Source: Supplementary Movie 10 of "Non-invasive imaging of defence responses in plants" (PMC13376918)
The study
The authors engineer plants that make their own light through the fungal bioluminescence pathway, with the luciferase gene placed under hormone-responsive promoters, and image defence hormone signalling with consumer cameras during wounding, pathogen infection and whitefly attack.

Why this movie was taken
It belongs to a set comparing needle wounding, wounding with needles dipped in whitefly extract, and live whitefly infestation in different reporter lines. Here a leaf of a 4-week-old Nicotiana benthamiana plant carrying the salicylic acid reporter (luciferase under the WRKY70 promoter; other pathway genes constitutive) was wounded with needles without whitefly extract. The methods describe mock needles as sterile and dipped in phosphate buffer, presumably the treatment here. Single panel, luminescence only, in false colour: black/blue is low, through purple and orange to white as high (colour bar 0 to 1008, units not stated). 30 s exposures every 30 min for about 7 days; the clock at lower right runs from 0 to about 165 h. No spatial scale is given.

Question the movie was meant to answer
Does needle wounding alone change light emission from the salicylic acid reporter leaf, and if so, where and when?

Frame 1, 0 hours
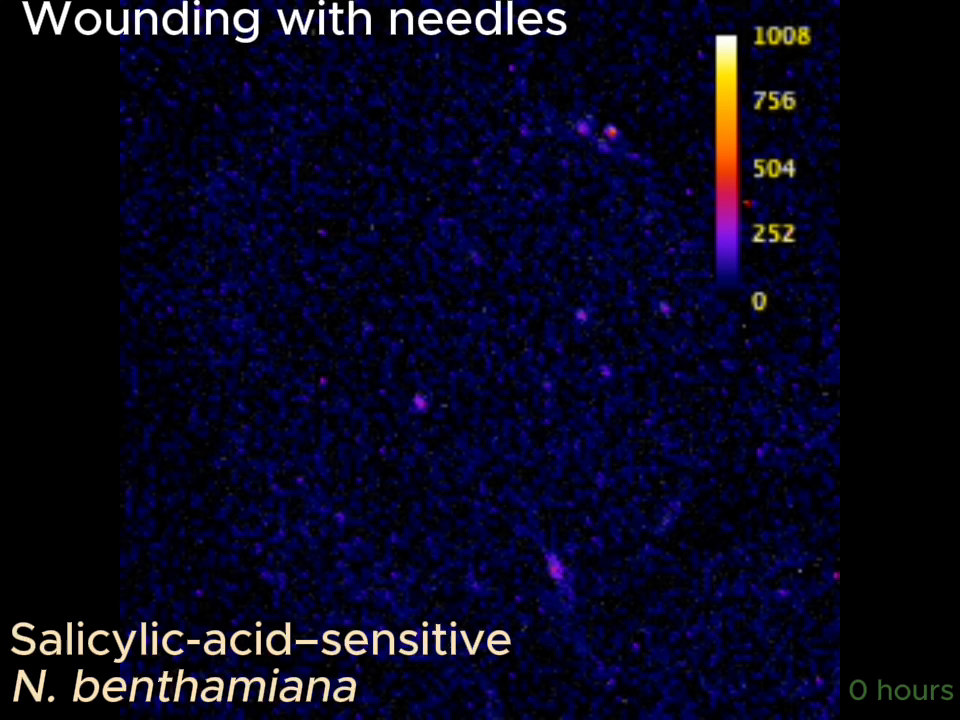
This leaf makes its own light: constitutively expressed fungal enzymes convert the plant's caffeic acid to hispidin and then to 3-hydroxyhispidin, the luciferin, which luciferase oxidises with oxygen to emit a photon. Only luciferase is under the WRKY70 promoter, so emission should rise where cells switch that promoter on. In Arabidopsis, salicylic acid activates WRKY70 largely through the co-activator NPR1, and WRKY70 promotes salicylic acid responses while restraining part of jasmonate signalling. Needles crush some cells and leave damaged neighbours; in other plants such wounding mainly triggers jasmonate, often at salicylic acid's expense. The experiment therefore asks whether puncture alone engages this reporter. Light is not a pure promoter readout, since wounding can also change the supply of caffeic acid, oxygen or luciferin.

At 0 hours the leaf's reporter output is close to the detection floor. Most of the tissue cannot be told from background noise, and the blade's outline and veins are not resolved. A few compact spots stand out, including a close pair and an elongated patch, mostly low on the scale. They could be punctured cells, locally higher basal expression or, for the smallest, noise; with puncture sites unmarked and no pre-wound frame, they cannot yet be called a wound response.

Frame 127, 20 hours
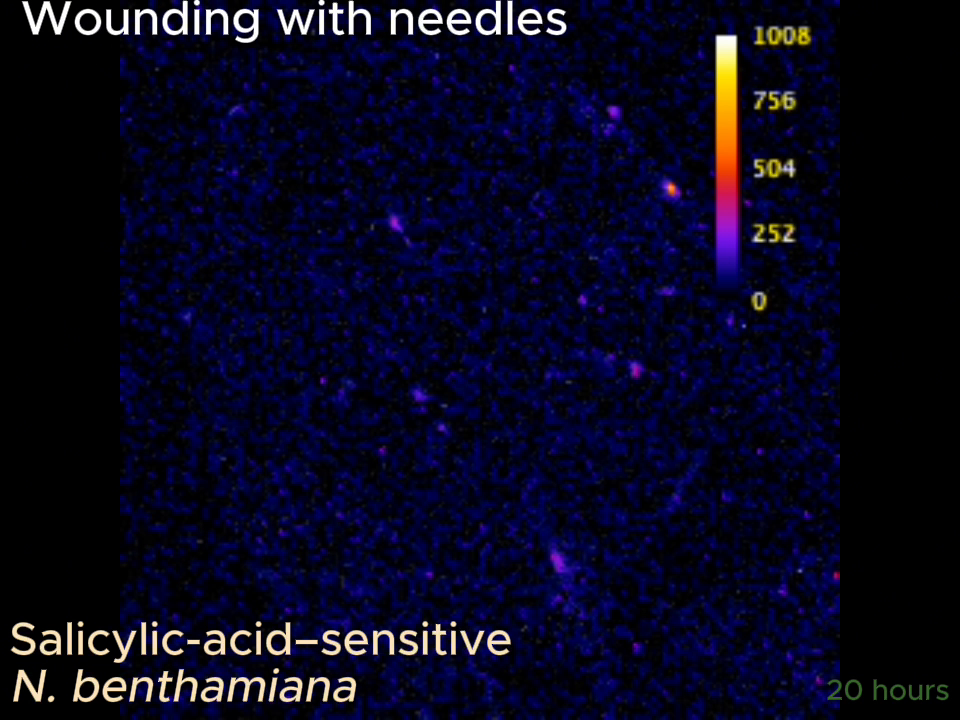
For its first 20 hours the wounded leaf shows no leaf-wide salicylic acid response: summed over several hours the blade glows just above its surroundings, and that level does not rise. Activity stays in small islands. The elongated patch near the leaf base and several compact spots persist, which argues that they are real tissue emission rather than noise, while the close pair weakens after about 14 hours.

New foci emerge slowly: one beside the central spot by about 10 hours, a short streak in the upper blade by 15, and the brightest, near the upper margin, only after about 16 hours, when it climbs towards the top of the scale within a few hours. Such delays fit renewed transcription and luciferase build-up better than instant chemistry at crushed cells. In the companion movies, a leaf of this reporter pricked with whitefly extract lights many foci between about 9 and 16 hours, whereas punctures in a constitutive-luciferase leaf are dark holes without clear bright rims at this stage. Local WRKY70 activation is therefore plausible here, more so than wound-raised caffeic acid alone, but few foci light, punctures are unmarked, and a small leaf shift may have exposed or refocused sources.

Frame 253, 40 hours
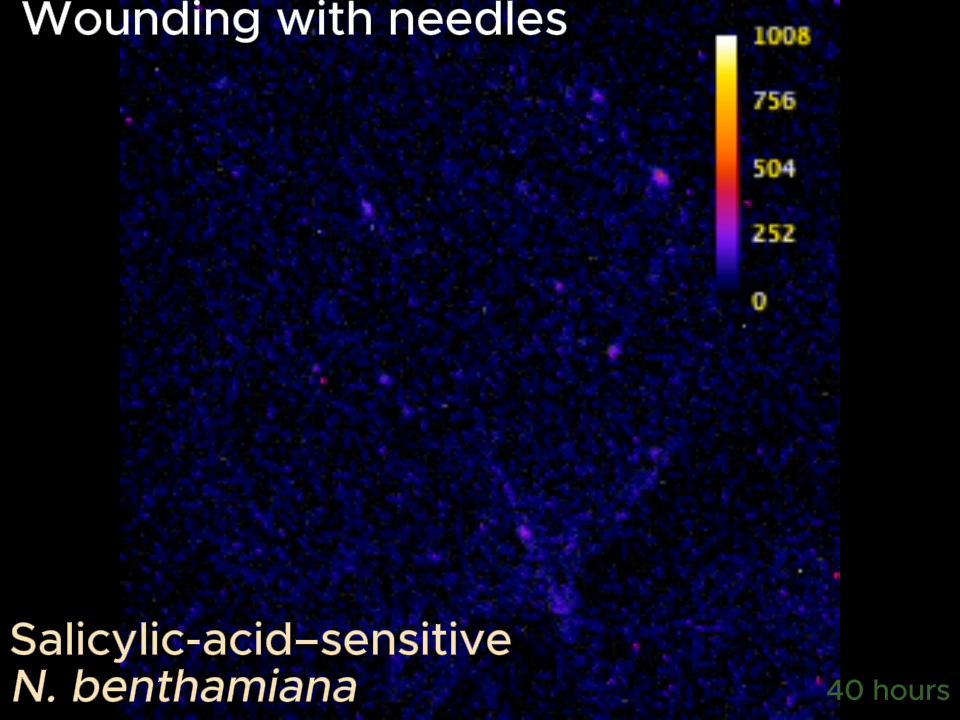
Tissue at the leaf base becomes the most extended source of light, while the blade shows no measurable rise. The elongated patch lies on the basal midrib; it dims somewhat as a fainter glow extends along the midrib and petiole, giving a streak by about 25 hours. A second line, hinted at by 20 hours and clearer by 35, converges with it in a V by 40. That line separates faintly glowing blade from a dark gap, beyond which a neighbouring leaf glows weakly, so it is the basal margin rather than a lateral vein. Vascular cells may be activating WRKY70, but lignifying veins are also rich in phenylpropanoid metabolism, so greater caffeic acid supply could light them without more luciferase. Nothing shows a signal travelling there from a puncture.

The brightest focus drops within hours to less than half its peak near 20 hours, then holds for most of a day around a third to a half of the scale, as a local response sustained for about a day would. The main foci shift together as the leaf moves or grows, so they belong to tissue. A few pinpoints stay fixed while the leaf moves, so they are probably camera defects.

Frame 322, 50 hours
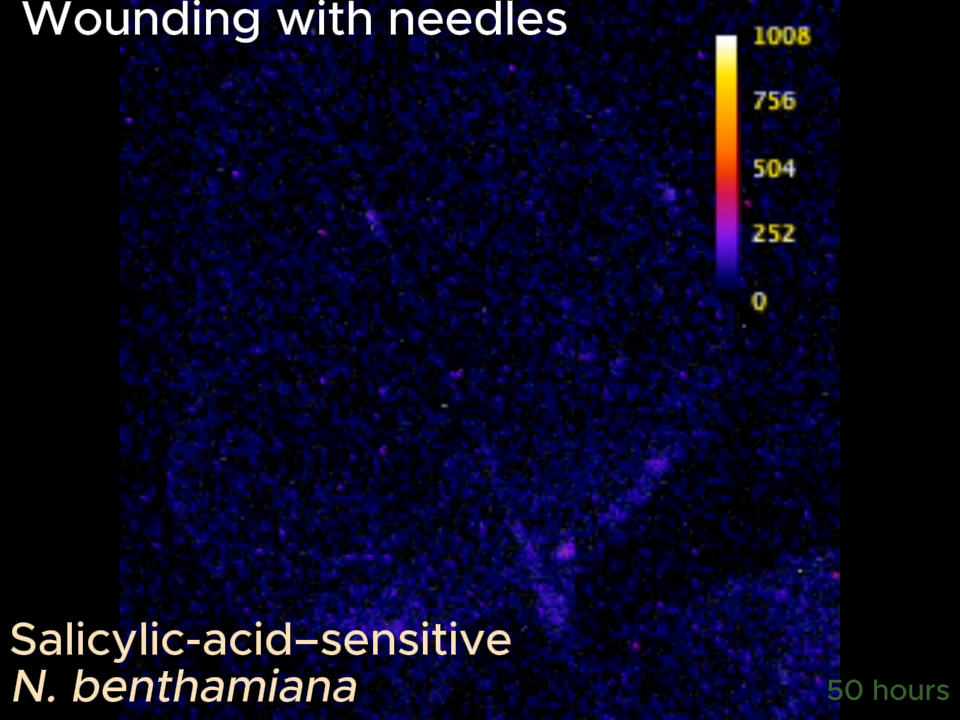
The blade's isolated foci wane while emission strengthens at the leaf base and in a neighbouring leaf. The former brightest focus drops to low scale and the central spot almost disappears by 50 hours, as expected if local WRKY70 activation or substrate supply subsides after a transient response. Meanwhile, a compact focus beside the petiole junction, weak just after 40 hours, brightens by about 45 and persists.

The blade's faint outline now shows that the broad, diffuse patch below its centre is this leaf's own basal lobe. Its glow starts to rise after about 45 hours, while the distal blade does not change. The neighbouring leaf, weakly visible since the start, also brightens from about 48 hours. This gain is well inside its edge, and the edge does not advance, so movement into view is a poor explanation, although a change in tilt could add to it. In the companion constitutive leaf, lamina light declines over the same hours, which favours higher WRKY70-driven luciferase over richer luciferin supply, with the caution that these are different plants. The rise has no puncture-like pattern, and without an unwounded control it cannot be attributed to wounding.

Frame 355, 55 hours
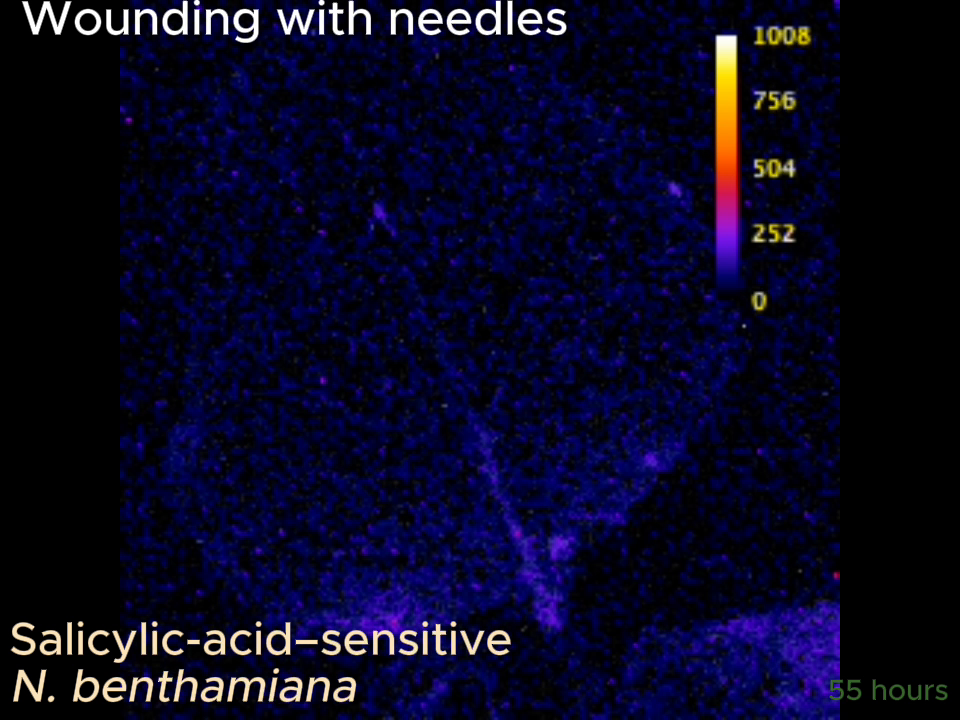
The midrib now glows well into the blade, making the main vein the clearest structure in the wounded leaf. Its narrow line continues from the petiole and is traceable early in the interval, then holds roughly the same reach. That argues against a front moving slowly along the vein. More likely, emission along the midrib rose just above the noise, through WRKY70-driven luciferase, richer phenylpropanoid supply in lignifying tissue, or simply its greater thickness. The upper streak lies almost in line with the midrib, so it may be a distal segment of that vein rather than a separate puncture.

The foci at the petiole junction and basal margin persist at low scale without growing, so no local response is spreading from them. The neighbouring leaf, by contrast, brightens and its edge sharpens. Emission shared by leaf base and neighbour suggests a plant-wide rise in substrate or reporter activity, perhaps developmental; leaf movement could contribute, and wounding is not shown to be the cause.

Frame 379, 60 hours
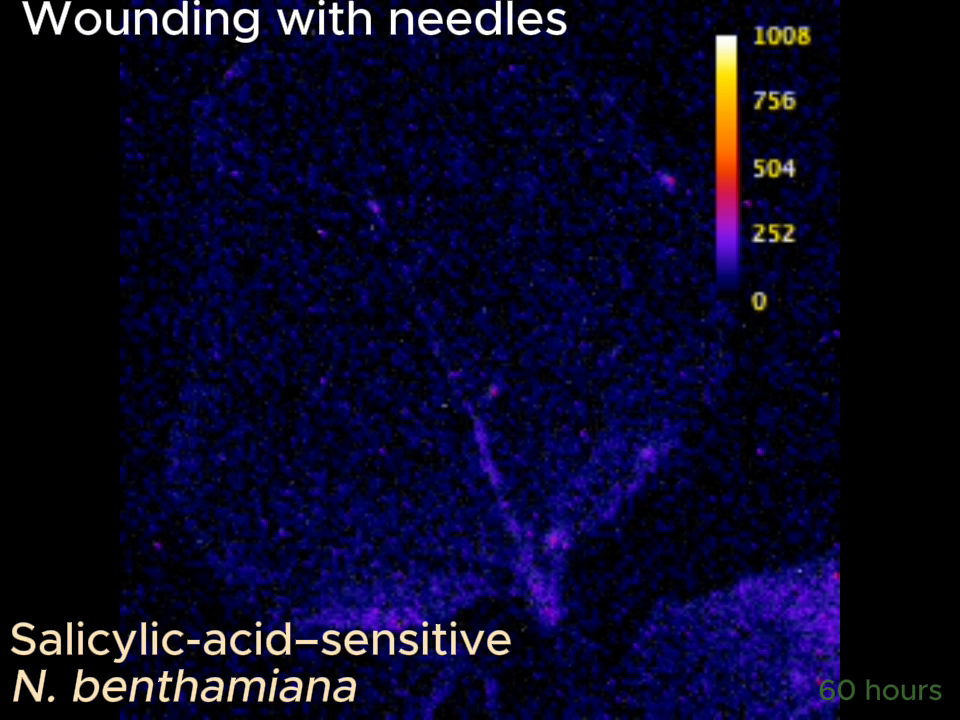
The basal half of the wounded leaf keeps brightening while its distal half stays flat. The basal blade's glow above background is now about three times or more what it was before 45 hours, and the midrib rises with it. Emission graded from base to tip fits development or vascular supply better than punctures scattered through the lamina. Faint emission also bridges the gap between the basal midrib and the upper streak, strengthening the view that the streak is distal midrib; the bridge comes and goes near the noise limit, so it is not a signal advancing along the vein.

A small focus beside the midrib becomes recognisable partway through the interval and persists. Its cells may be switching on WRKY70 or receiving more luciferin, but onset more than two days after wounding makes a direct puncture response uncertain. The basal margin also glows more continuously between its two persistent foci, perhaps because the tissue is folded, thicker or more active.

The neighbouring leaf's edge shifts back and forth before ending farther into view. That movement enlarges its visible area, but its interior is itself brighter than it was at 50 hours, so more light per area, and not only movement, lies behind its gain.

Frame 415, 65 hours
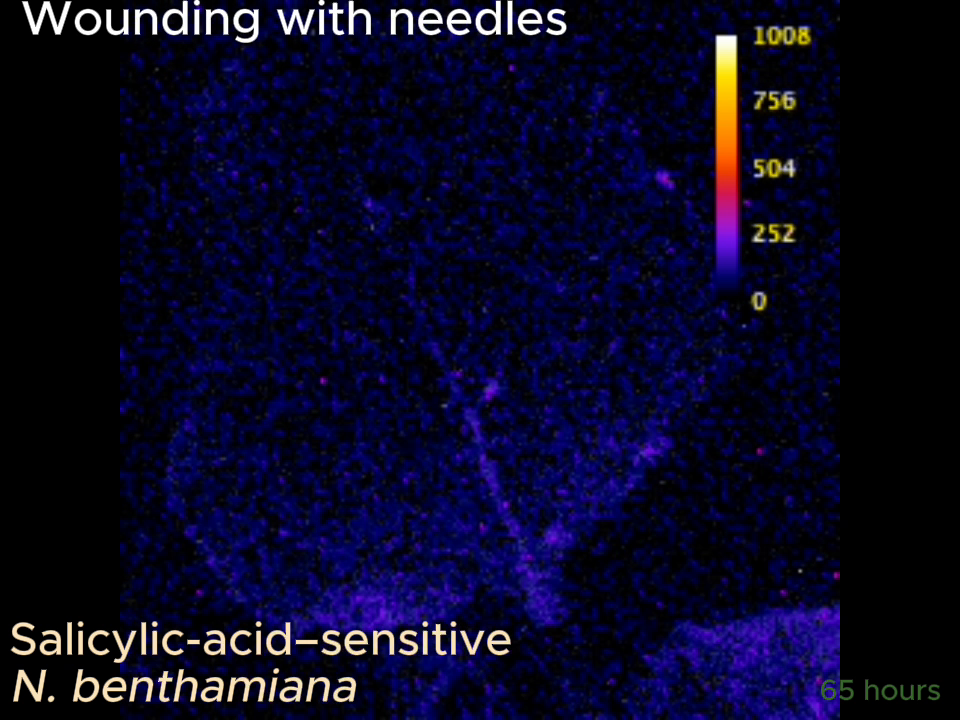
The wounded leaf's basal tissues reach a plateau. The basal blade is at its brightest so far at about 65 hours, roughly four times its level above background before 45 hours, while the distal blade stays unchanged and no new focus appears. The petiole-junction focus brightens to its own maximum near 64 hours and then begins to fade, so this is more than flicker. The midrib's faint distal stretch reappears repeatedly, although the streak at its far end almost vanishes by 65 hours, as expected for tissue glowing near the noise limit. The focus beside the midrib keeps its place relative to the vein and looks slightly elongated, so it is a persistent tissue source, perhaps a small patch of WRKY70-active or phenylpropanoid-rich cells.

The blade margin opposite the basal foci is now traceable and curves into the bright basal lobe, which may overlap other tissue.

The neighbouring leaf's edge swings and ends farther out of view, yet its visible tissue stays similarly bright. Movement therefore explains its smaller visible area without any drop in reporter activity.

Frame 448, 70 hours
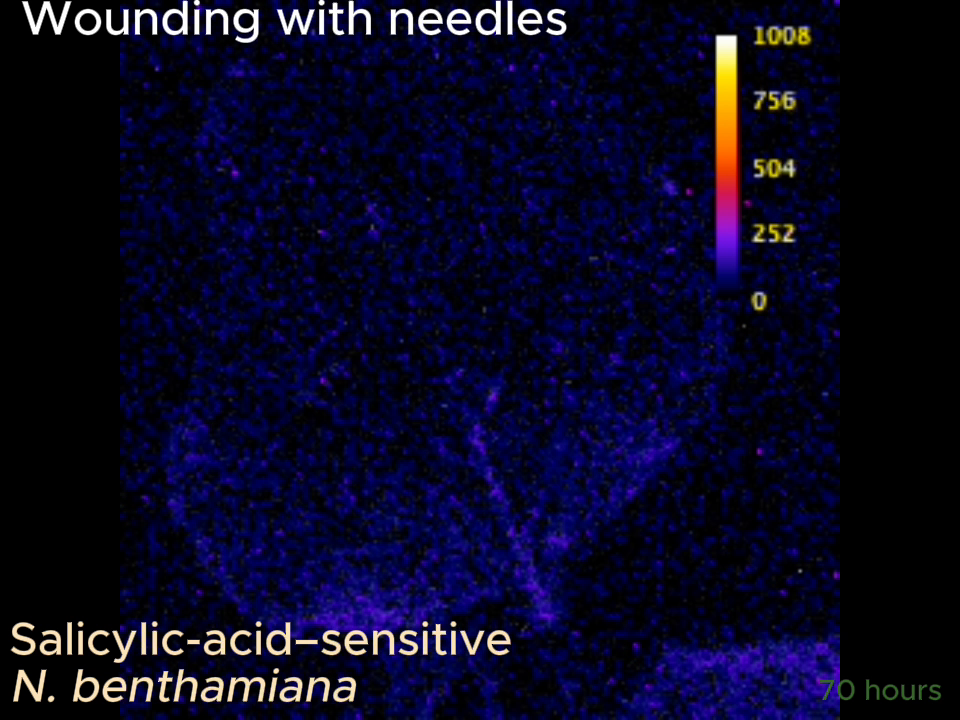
The wounded leaf's weak output begins to ease in the same tissues, with no new focus or spreading response by 70 hours. The petiole-junction focus has lost about 40% of its peak brightness over several hours, the midrib base and basal blade slip back a little, and the distal midrib fades below the noise late in the interval. Several tissues dimming together suggests a fall in a shared input rather than separate local shutdowns. In the companion movie of the constitutive line, light also ebbs after about 64 hours, so luciferin supply or general physiology could cause this without a change at the WRKY70 promoter.

The compact focus on the basal margin gives way to a broader, diffuse glow as the margin changes shape. The tissue was probably folded or seen edge-on and has tilted or flattened, so its earlier brightness may owe more to geometry than to a local cluster of WRKY70-active cells. The neighbour's edge again withdraws without obvious dimming, fitting leaf movement.

Much of the blade outline is intermittently traceable, showing a faint glow across the leaf, strongest in its basal half, rather than silence between foci.

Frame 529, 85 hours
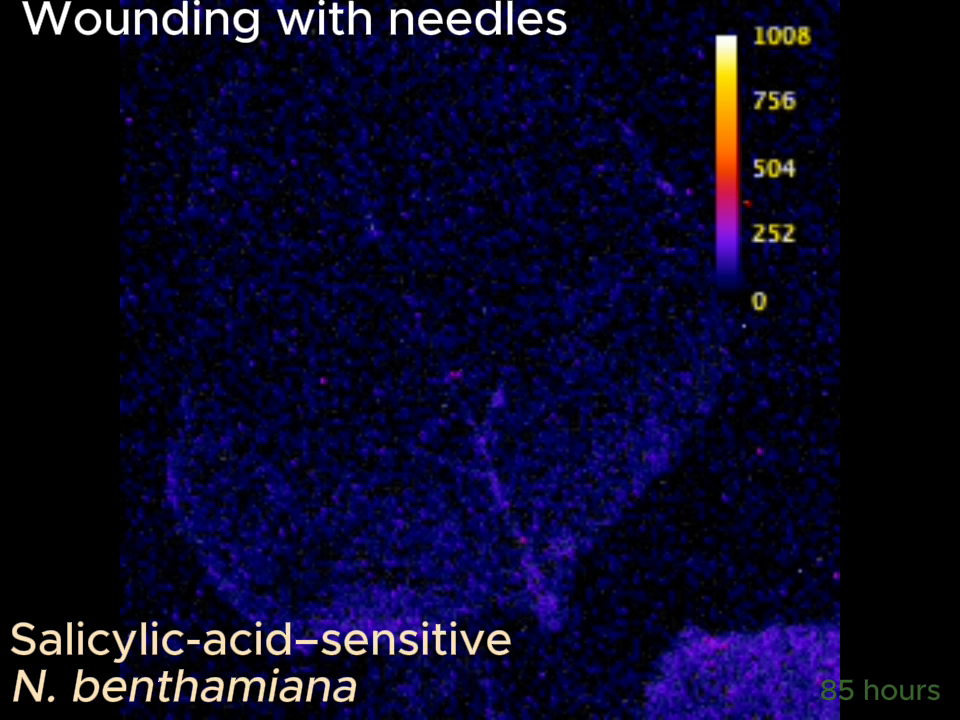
The wounded leaf still shows no spreading salicylic acid response by 85 hours; weak emission stays in its midrib, petiole junction and base. The midrib's distal stretch comes and goes with the noise, and the focus beside it keeps its place and brightness. The basal margin changes from nearly straight to more rounded, with diffuse glow behind it, so the blade is probably flattening or expanding. The upper focus opposite the base falls on the faint blade edge, making it marginal tissue rather than an obvious puncture in the lamina.

The neighbouring leaf stays withdrawn until about 80 hours, then returns with a sharp edge, and its tissue becomes well over half as bright again above background. A change in angle during the swing could contribute. The wounded leaf's midrib base gains too, but only slightly, while its basal blade does not. The constitutive leaf of the companion movie brightens over the same hours, about a day after its previous peak, so part of the rise may be a daily change in luciferin supply or general physiology rather than WRKY70 activity. The neighbour's larger share is unexplained, and wounding is not an obvious cause.

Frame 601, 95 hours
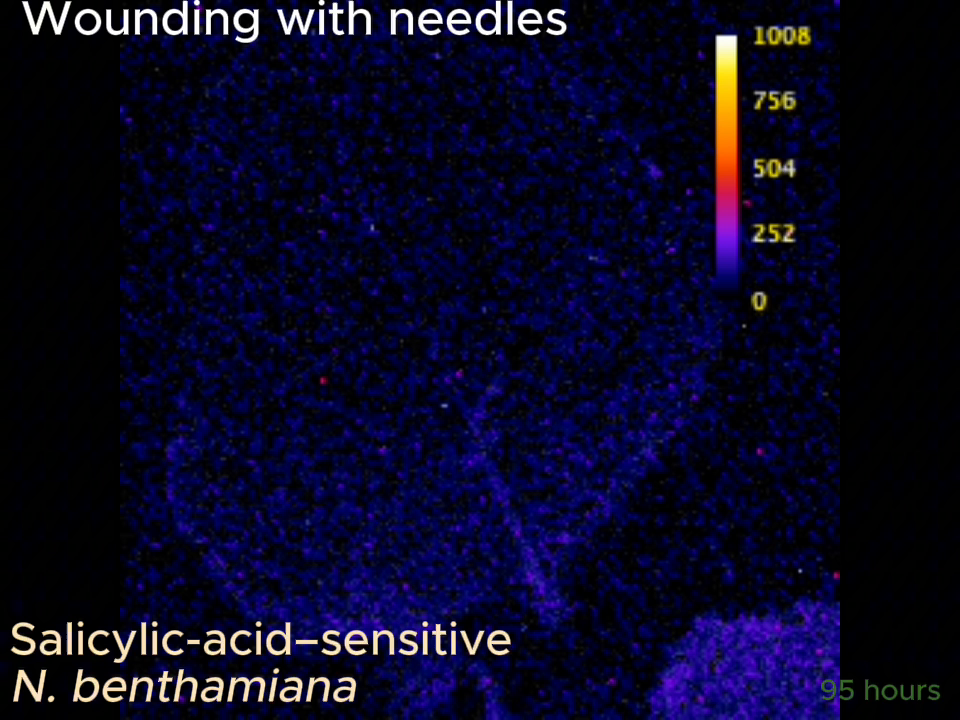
Light output eases slightly across the plant, and by 95 hours no salicylic acid response has spread from any focus. The wounded leaf's midrib base, its basal blade and the focus beside the midrib all lose a modest share of their emission. That small focus flickers close to background in single exposures, but it still stands out when several hours are summed, so its cells have not shut down.

The neighbouring leaf passes a maximum near 90 hours, about a day after its previous high, then dims a little while staying far brighter than before 80 hours. Its edge dips slightly, then moves farther into view and becomes rounder, so withdrawal does not explain the dimming. The constitutive leaf of the companion movie also dims towards 100 hours after a peak near 88. A shared daily change in precursor supply, oxygen use, temperature or enzyme activity would fit such coordinated ebbing, because it needs no change at the WRKY70 promoter. Leaf expansion probably adds to the neighbour's movement, which is not a simple copy of its swing after 60 hours.

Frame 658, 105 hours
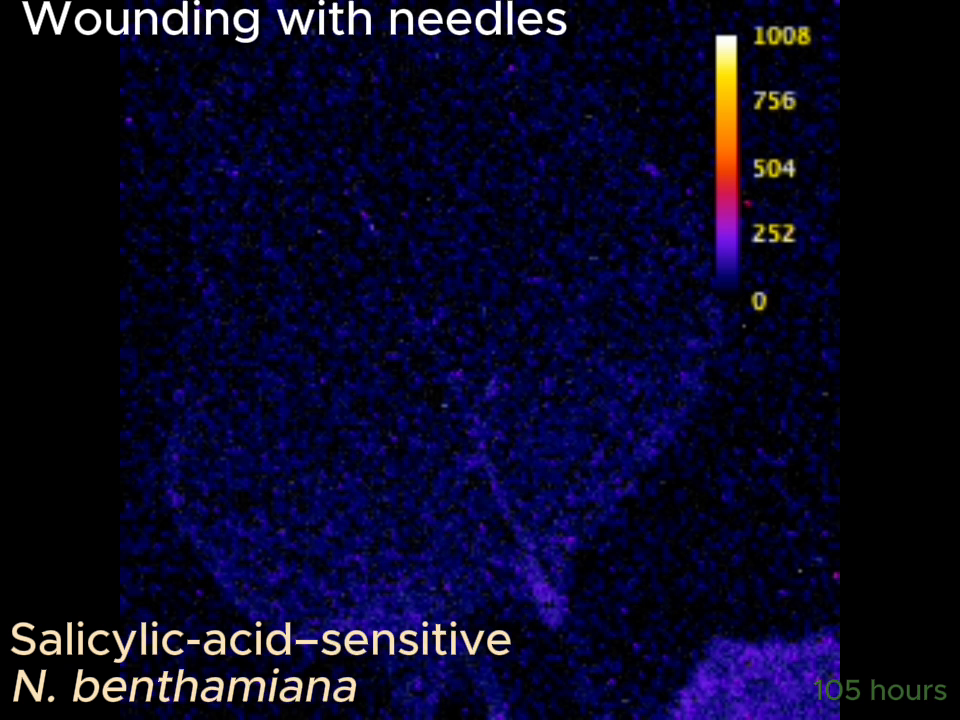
Emission rises together in the wounded leaf and its neighbour, without any response spreading from a focus by 105 hours. The midrib base brightens by roughly a quarter after about 100 hours and looks more compact, while the midrib beyond it stays thin and flickering. The focus beside the midrib remains in place and gains slightly. Tilting that stacks more glowing tissue along the line of sight could contribute at the midrib base, but not so readily in a separate leaf at the same time.

The neighbouring leaf's edge withdraws while its visible tissue grows brighter, so its activity rises as its area in view falls. The constitutive leaf of the companion movie brightens over the same hours, again about a day after its last peak. The likeliest common cause is therefore a daily change in luciferin supply or general physiology, with any WRKY70 contribution hidden on top of it.

The neighbour's withdrawal, roughly a day and a half after the previous long one began, makes reversible leaf movement likely, though not a strict 24-hour rhythm. Differential petiole growth drives such movements in other plants.

